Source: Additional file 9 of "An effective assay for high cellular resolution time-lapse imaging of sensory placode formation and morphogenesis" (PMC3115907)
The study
The authors develop a culture and imaging assay for transverse slices of the chick embryo head, kept in collagen at 38°C, to follow trigeminal placode cells live. Surface ectoderm was electroporated in ovo at stages 9-10, so labelled cells in the underlying mesenchyme are ectoderm (placode) derived. No perturbation is applied.

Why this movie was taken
It looks at labelled placodal neurons in the ganglionic anlage, in the mesenchyme ("mes" in the frames). Membrane GFP (green) shows cell shape and processes; H2B-RFP (red) marks nuclei. Single panel; widefield fluorescence without deconvolution, 20× objective, 45 µm z-stack (apparently projected), one frame every 3 min for 336 min. Solid arrows in the first frame point to placodal neurons; the dashed outline is not explained in the caption. The slice's stage is probably 14-15, but is not given for this movie. No scale bar or clock is visible in the two frames seen.

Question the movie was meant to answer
How do the shape, processes and positions of placodal neurons in the ganglionic anlage behave over time, and do the cells interact with each other?

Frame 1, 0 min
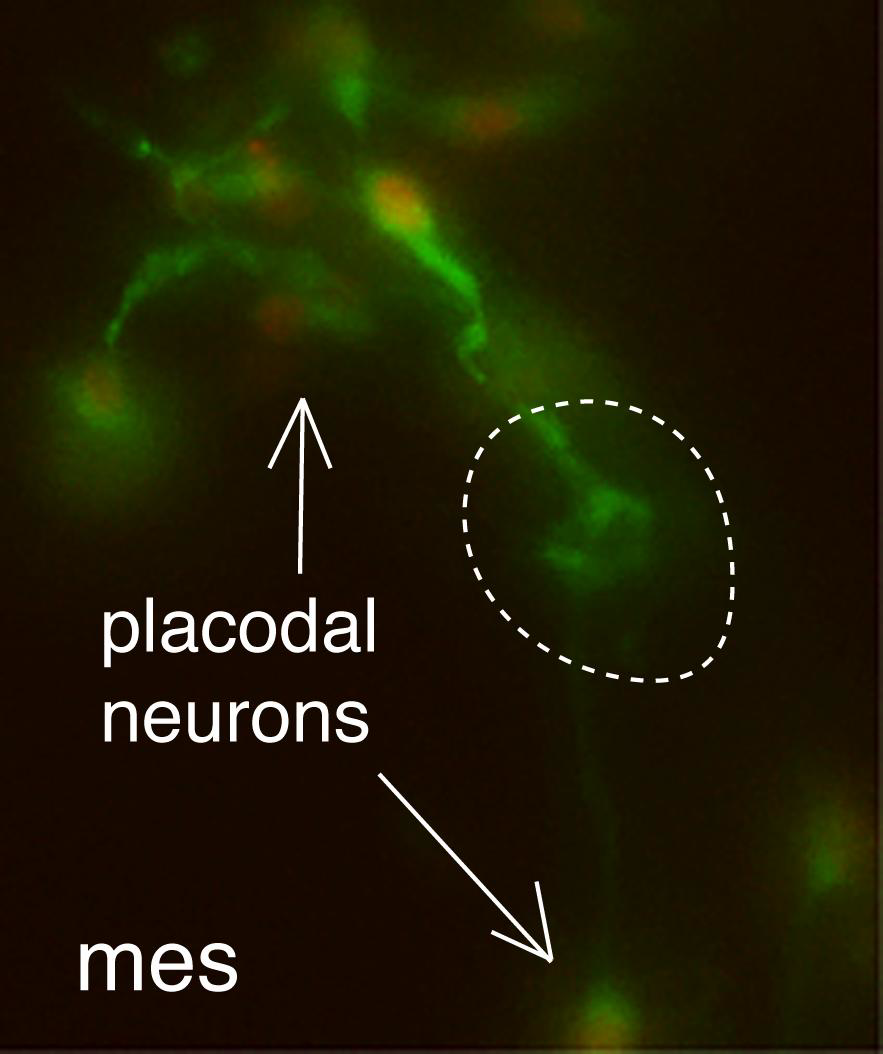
The trigeminal ganglion is being assembled here from single neurons scattered through the head mesenchyme. In chick, trigeminal placode cells begin neuronal differentiation while still in the surface ectoderm, then delaminate, migrate inward and condense with neural crest cells into the ganglion. Because only ectoderm was electroporated, the labelled cells are placode-derived; the crest and mesenchyme around them are present but dark, so an apparently empty gap is really tissue. Membrane GFP outlines cell bodies and processes, and H2B-RFP marks where each nucleus sits. The movie asks whether these neurons hold their positions or keep moving, and whether their processes bring them into contact.

At the start the neurons have already left the ectoderm and are polarised, but they form a loose network rather than a compact ganglion. The brightest neuron has its nucleus at one end and a stout process that narrows to a kinked tip, directed toward the outlined region. There, branched, membrane-rich material shows no clear nucleus, so it may be a growth cone-like ending or a cell with a weakly labelled or out-of-focus nucleus. A very thin process runs between it and the distant lower neuron, and another neuron's process arches to a rounded cell body. These look like contacts, but in a projected, blurred stack, overlap at different depths could mimic them.

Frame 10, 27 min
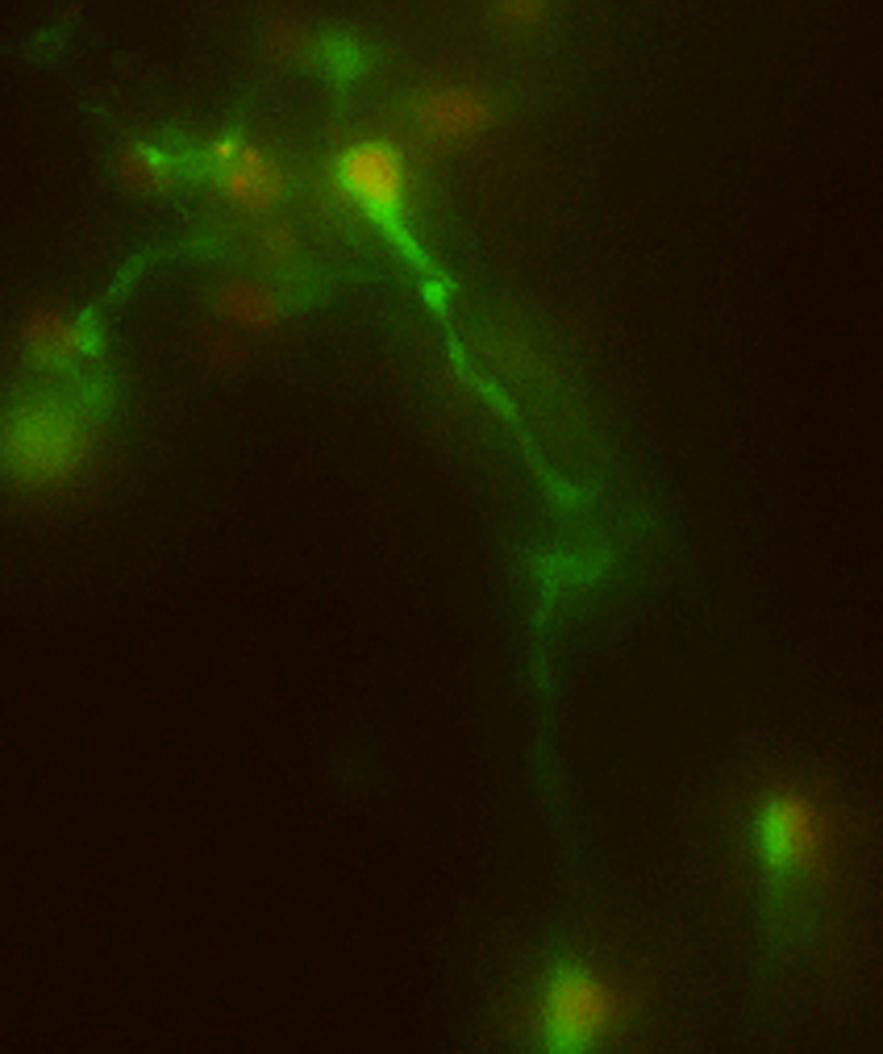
The neurons are remodelling their processes while their cell bodies largely stay put. The brightest soma and the distant lower neuron shift by similar amounts in the same direction, which fits drift of the slice rather than migration. From 6 min the bright neuron's process looks continuous with the strand beyond its former kinked tip. It then straightens, keeping a swelling where its stout base narrows. Growth, tension or a focus change could each have closed the gap that quickly.

The branched material still shows no nucleus and now separates into two parts: the end of this process, and a broad T-shaped ending on the thread leading to the lower neuron. That favours process endings over a hidden cell, probably two growth cone-like tips facing each other, though a contact is not proven. The thread is clearer by 24 min near this ending. The arching process stays at its neighbour's nucleus, where membrane-rich knobs appear by 24 min, consistent with a persistent but dynamic contact.

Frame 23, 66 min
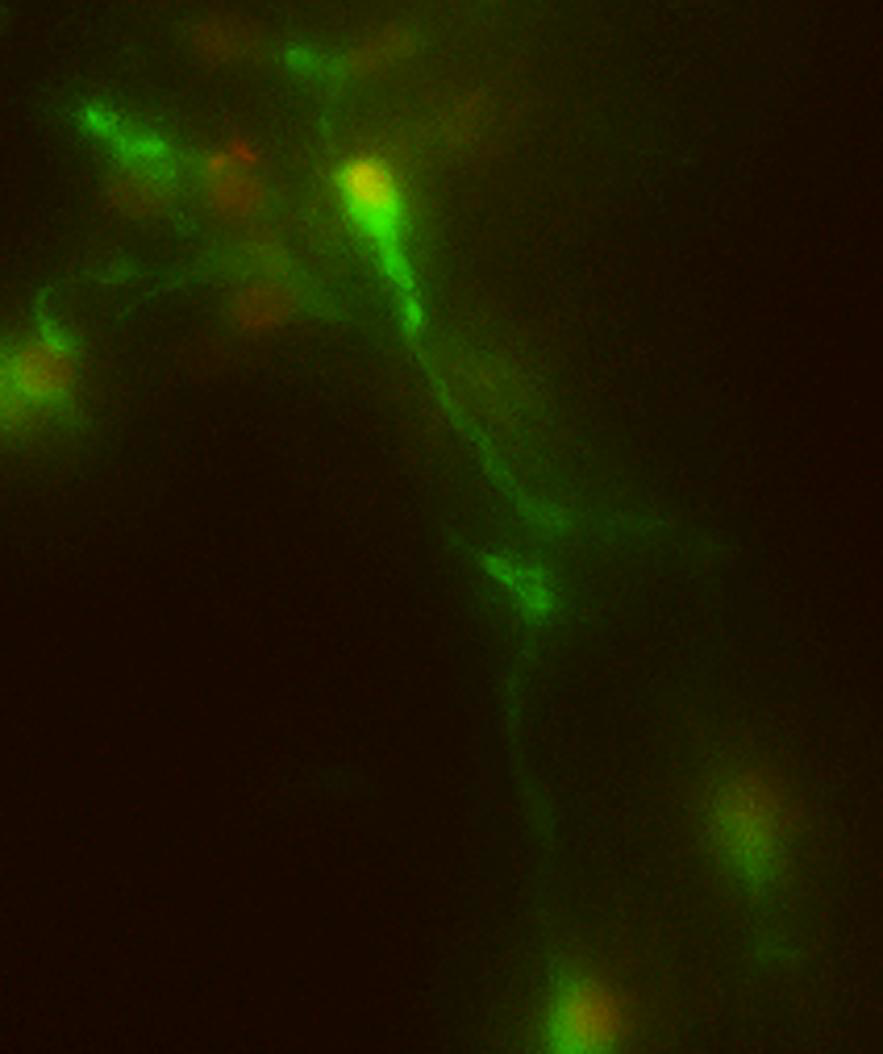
The neurons are exploring with their process tips while most cell bodies hold station, and contacts now look intermittent. The bright neuron's ending and the facing ending on the lower neuron's thread approach and appear joined around 39-54 min, then separate by 60 min. The lower ending swings to the other side and puts out a fine filament, while the bright neuron extends a thin side branch. Cycles of actin-driven protrusion and withdrawal would fit, though adhesion cannot be judged from a projection.

The bright neuron's proximal process thickens beside its soma, so cytoplasm is probably being redistributed. Its nucleus barely moves relative to the lower neuron, so this is not yet clear migration.

The arching process pulls away from its neighbour's nucleus by 39 min, folds and thins, then curls back onto that cell by 66 min. My earlier "persistent contact" is better read as repeated touching. The outlying neuron is the exception among the cell bodies: its nucleus creeps a little under one nuclear diameter toward the cluster, beyond drift, although its short process with a forked tip points the other way.

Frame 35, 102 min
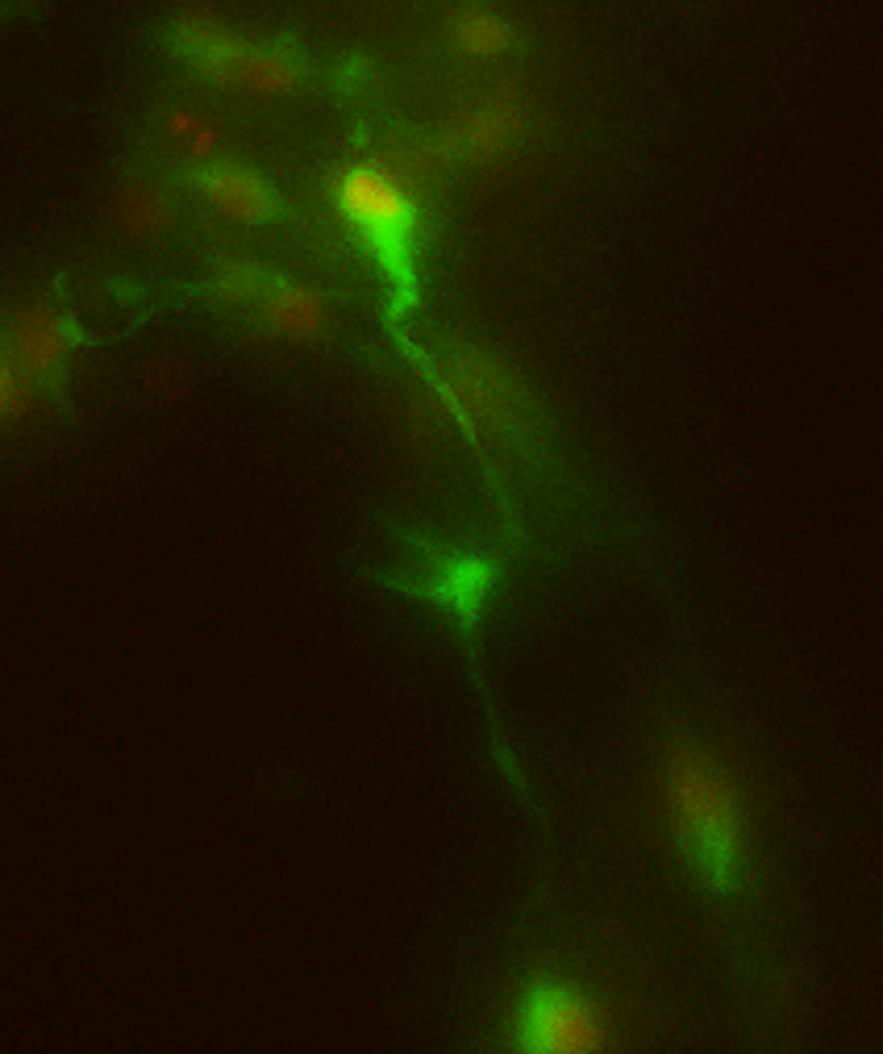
The neurons keep rebuilding their processes and changing contact sites. The lower neuron's ending grows most: it broadens into a triangular growth cone, sends a long, fine filament past the bright neuron's process around 84-90 min, loses sight of it, then by 102 min points several short filaments away from the facing tip. That fits filopodial sampling, with actin probably driving extension and withdrawal. The facing tips remain close, but contact is unproven. The bright neuron's side branch fades, through retraction or loss of focus, while its thick proximal process shortens and kinks; its nucleus shows little net advance.

The arching process keeps touching its neighbour until about 84 min, then that branch detaches. Its lower branch lengthens and reaches the same cell by 102 min, so one branch replaces another. The knob left on the neighbour during the gap may be that cell's own protrusion or a remnant. The nucleus at the base of this process, probably its own, shifts toward the bright neuron by more than half a nuclear diameter by 84 min.

Above the arching process, another cell's long membrane-rich process thins and shortens toward its soma, whose nucleus barely moves. The outlying neuron meanwhile closes on the cluster by about one more nuclear diameter, so at least one cell body is travelling.

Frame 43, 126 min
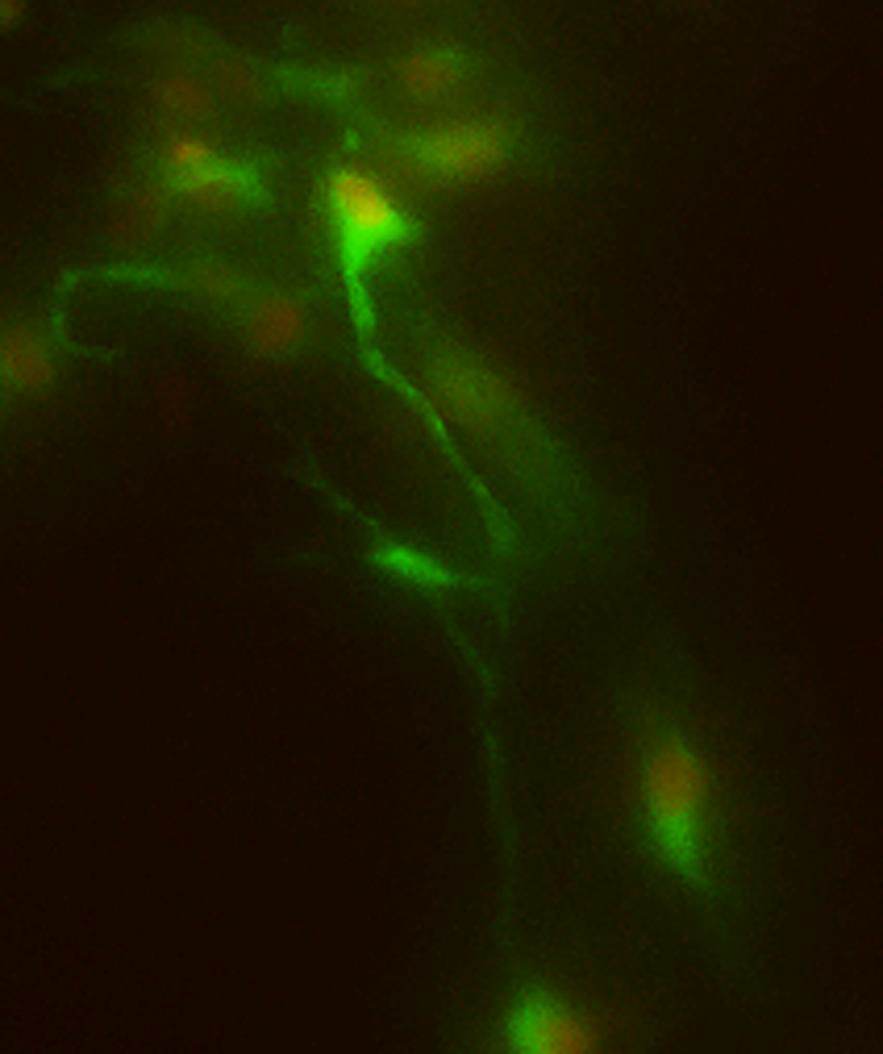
The lower neuron's apparent growth cone is turning its advance away from the bright neuron while staying tethered to it. From 105 to 111 min its membrane spreads into a fan on the far side, leaving a tapered tail that meets or overlaps the bright neuron's tip. By 123-126 min the fan has narrowed to a spindle led by a long, fine filament, as if broad sampling has given way to one favoured direction. Actin-driven protrusion against a sticky rear contact could do this. The fainter join to the lower neuron's thread makes ownership of this ending less certain than I implied.

The bright neuron's thick proximal process gives way to a slimmer shaft and a broad-based, angular soma, while its distal end thickens by 111 min. Cytoplasm has probably been redistributed both ways; its nucleus still shows no clear advance.

The arching process's lower branch releases its neighbour and curls back by 111 min. The upper branch then dominates, hooking past that cell with its tip turned away. The outlying neuron still creeps toward the cluster, its nucleus at the end nearer the cluster and its membrane-rich pole facing away.

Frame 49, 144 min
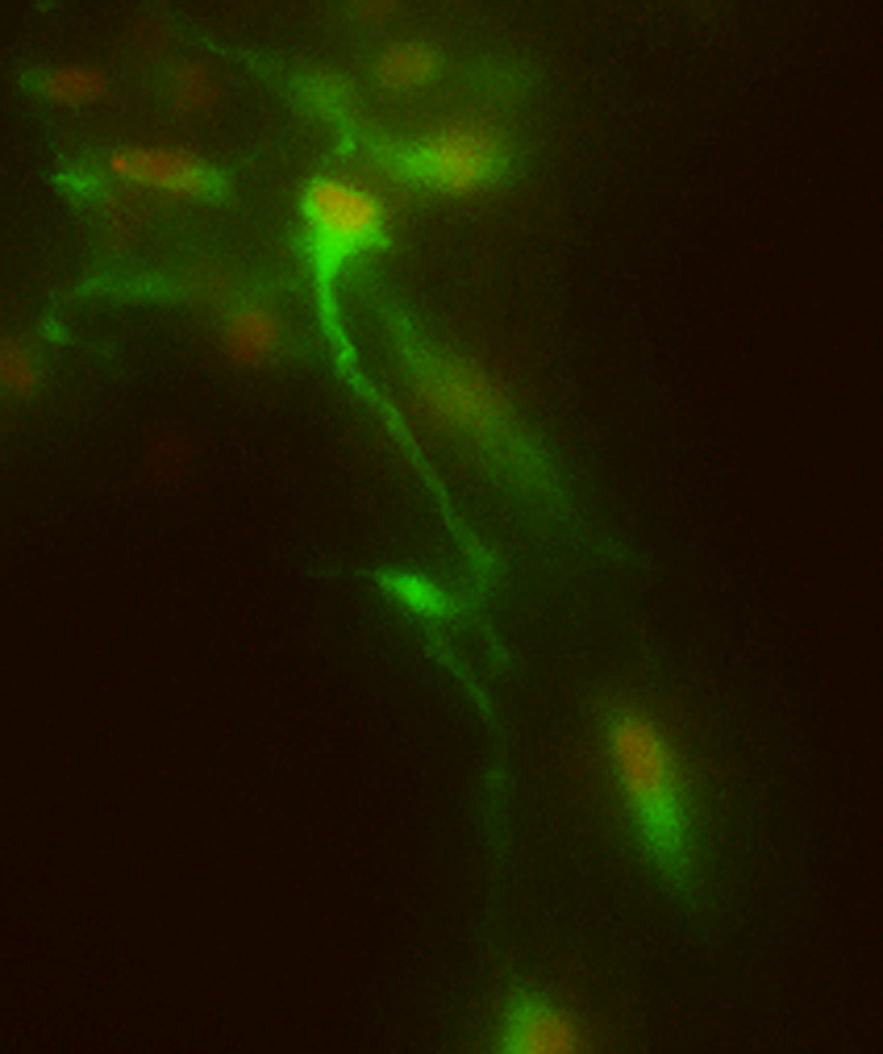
The lower ending abandons the direction it seemed to favour at 126 min, so that filament was another exploratory probe rather than a committed advance. It shortens steadily until about 135 min, leaving a ruffled front; by 141-144 min the ending has compacted and carries a fine filament at a new angle. Actin-driven withdrawal and fresh protrusion would explain such quick reorientation.

The ending's tail curves continuously into the bright neuron's tip around 132-138 min, then this join becomes patchy as its link to the lower neuron's thread strengthens, so ownership of the ending stays open. The bright neuron's tip puts out a short-lived filament around 138-141 min toward the spindle-shaped cell that lies along its process, and a small branch beside the thread, while its soma shows no clear advance beyond slice drift.

The arching process draws in its hook, leaving a knob beside its neighbour. Above it, another cell shows a membrane-rich extension at either end of what looks like one elongated nucleus, though overlapping cells could give the same picture.

The outlying neuron advances faster toward the cluster, by well over half a nuclear diameter in these 18 min. Since about 21 min it has come roughly three nuclear diameters nearer the bright neuron, while the bright and lower neurons kept their spacing, so this is real displacement rather than drift.

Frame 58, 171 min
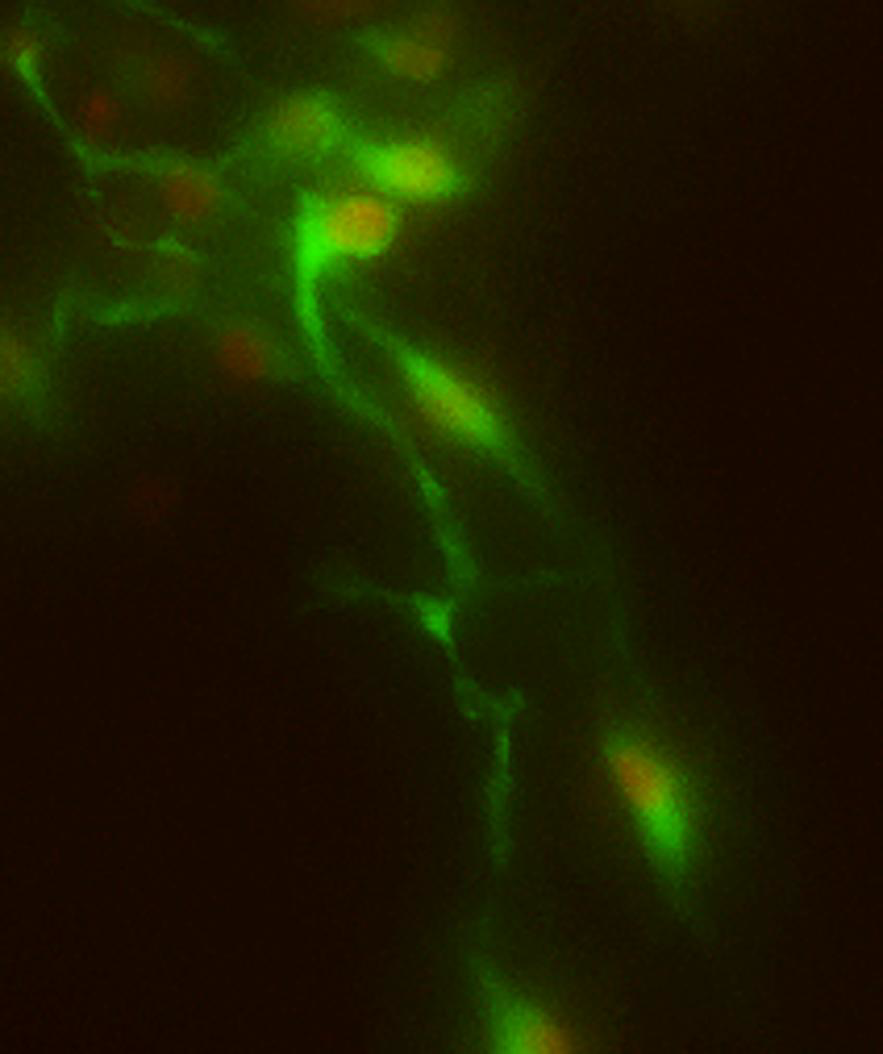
The bright neuron is reshaping its soma rather than travelling along its process. After 156 min its nucleus moves off the process axis while membrane-rich cytoplasm gathers opposite it, continuing into a thicker proximal shaft and, by 168 min, a blunt spur. A neighbouring neuron shortens and shifts toward it, narrowing the gap between their nuclei from about two and a half to under two nuclear diameters. This could be the start of local clustering, though the projection cannot show adhesion.

The bright neuron's tip sends a side filament to the fine strand between the spindle-shaped cell and the outlying neuron by 153 min, and it lasts to 171 min, unlike the earlier brief probe. The facing ending shrinks to a small node against this tip while still sampling with a branched filament. Its thread buckles from 162 min and grows a small branch, perhaps from slack or local protrusion.

The outlying neuron stops approaching at about 150 min and begins to edge back, toward its membrane-rich pole.

Beyond the cluster, a newly visible process puts out a forked branch. The elongated nucleus seen at 144 min resolves into a rounder nucleus and a separate nuclear signal, so overlap probably produced it.

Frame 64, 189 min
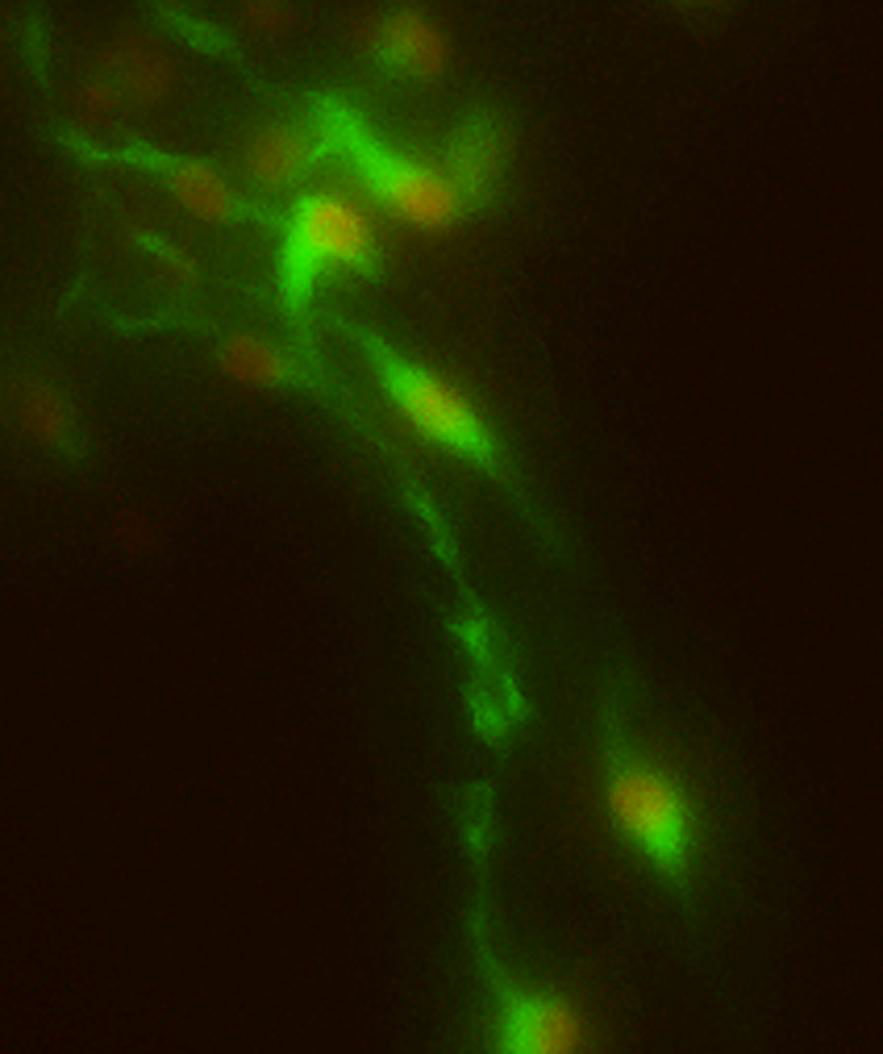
The chain between the bright neuron and the lower neuron is breaking, and each side reorganises its own tip. The probing filaments beside the node withdraw by 180-183 min, including the bright neuron's side filament. The buckled thread then parts below its bend, with a clear gap by 183 min. The lower neuron's process ends in a small fan and becomes continuous back to its soma, consistent with a re-formed growth cone. The node and bend compact into a ruffled clump that stays with the bright neuron's tip, so assigning that ending to the lower neuron is now doubtful. Tension or loss of adhesion could explain the break, though a thin strand may be undetected.

The bright neuron's membrane gathers into a short stub while its shaft beyond dims, through thinning or defocus. Its neighbour instead elongates: a thick, forked process grows away as its nucleus shifts to the opposite end, and the two nuclei come no closer, so the clustering I suggested does not progress.

Farther out, the arching link fades by about 180 min, leaving a straighter process at its partner's nucleus. The outlying neuron continues its slow retreat, opening its distance from the bright and spindle-shaped cells by about half a nuclear diameter.

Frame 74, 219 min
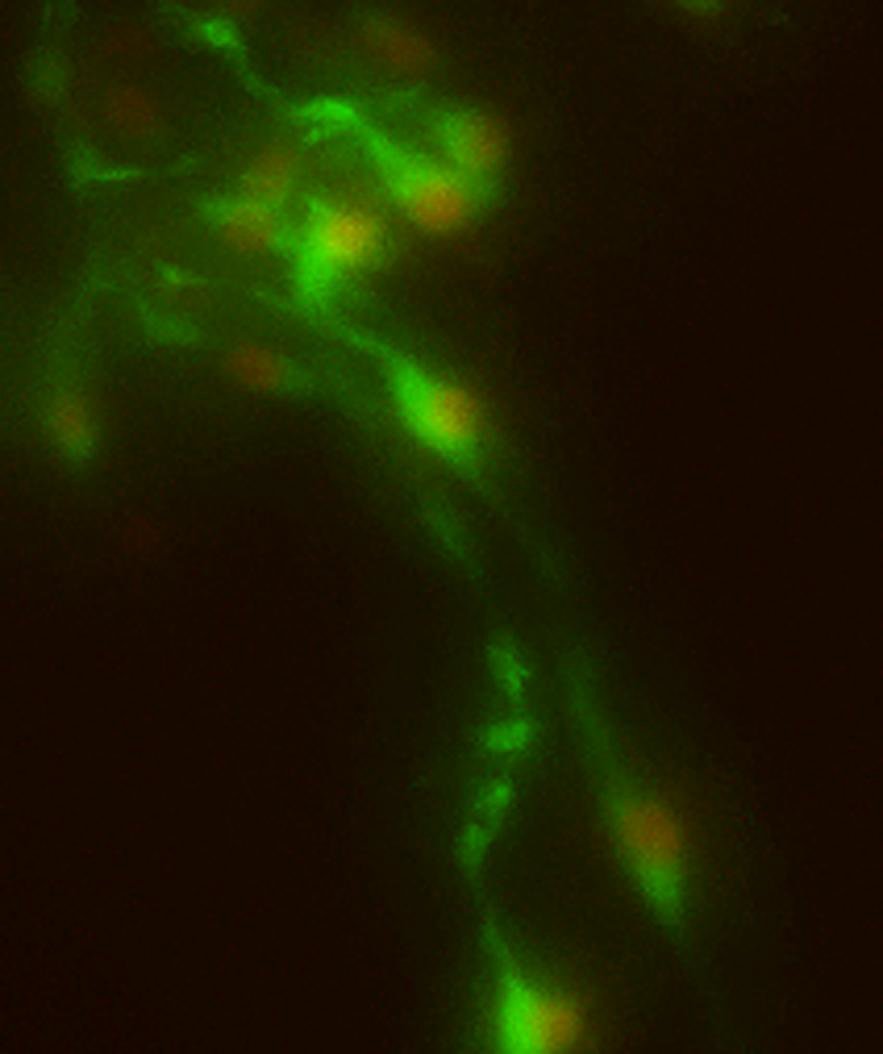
The neurons are drawing together and re-forming links, so local clustering resumes after all. A neuron beside the bright neuron shifts its nucleus toward it further than drift explains, most noticeably by 195 min and again by 219 min, closing about half a nuclear diameter. It is a different cell from the arching process's former partner, which stays well outside the group. Its membrane gathers around the nucleus while its outward process thins and seems left behind, which fits nucleus and soma advancing as the rear detaches. The spindle-shaped cell sends a thickening process to the bright neuron's base and broadens as its nucleus moves to one side. Contact there is plausible but unproven in a projection.

The broken chain also closes: the lower neuron's fan spreads, reaches the ruffled clump by about 198 min, then narrows. By 210 min a beaded strand has replaced both, perhaps because membrane and cytoplasm pool along thin, overlapping processes. The bright neuron's shaft above stays faint, so continuity to its soma is uncertain.

The outlying neuron edges slightly farther from the cluster, trailing a longer process.

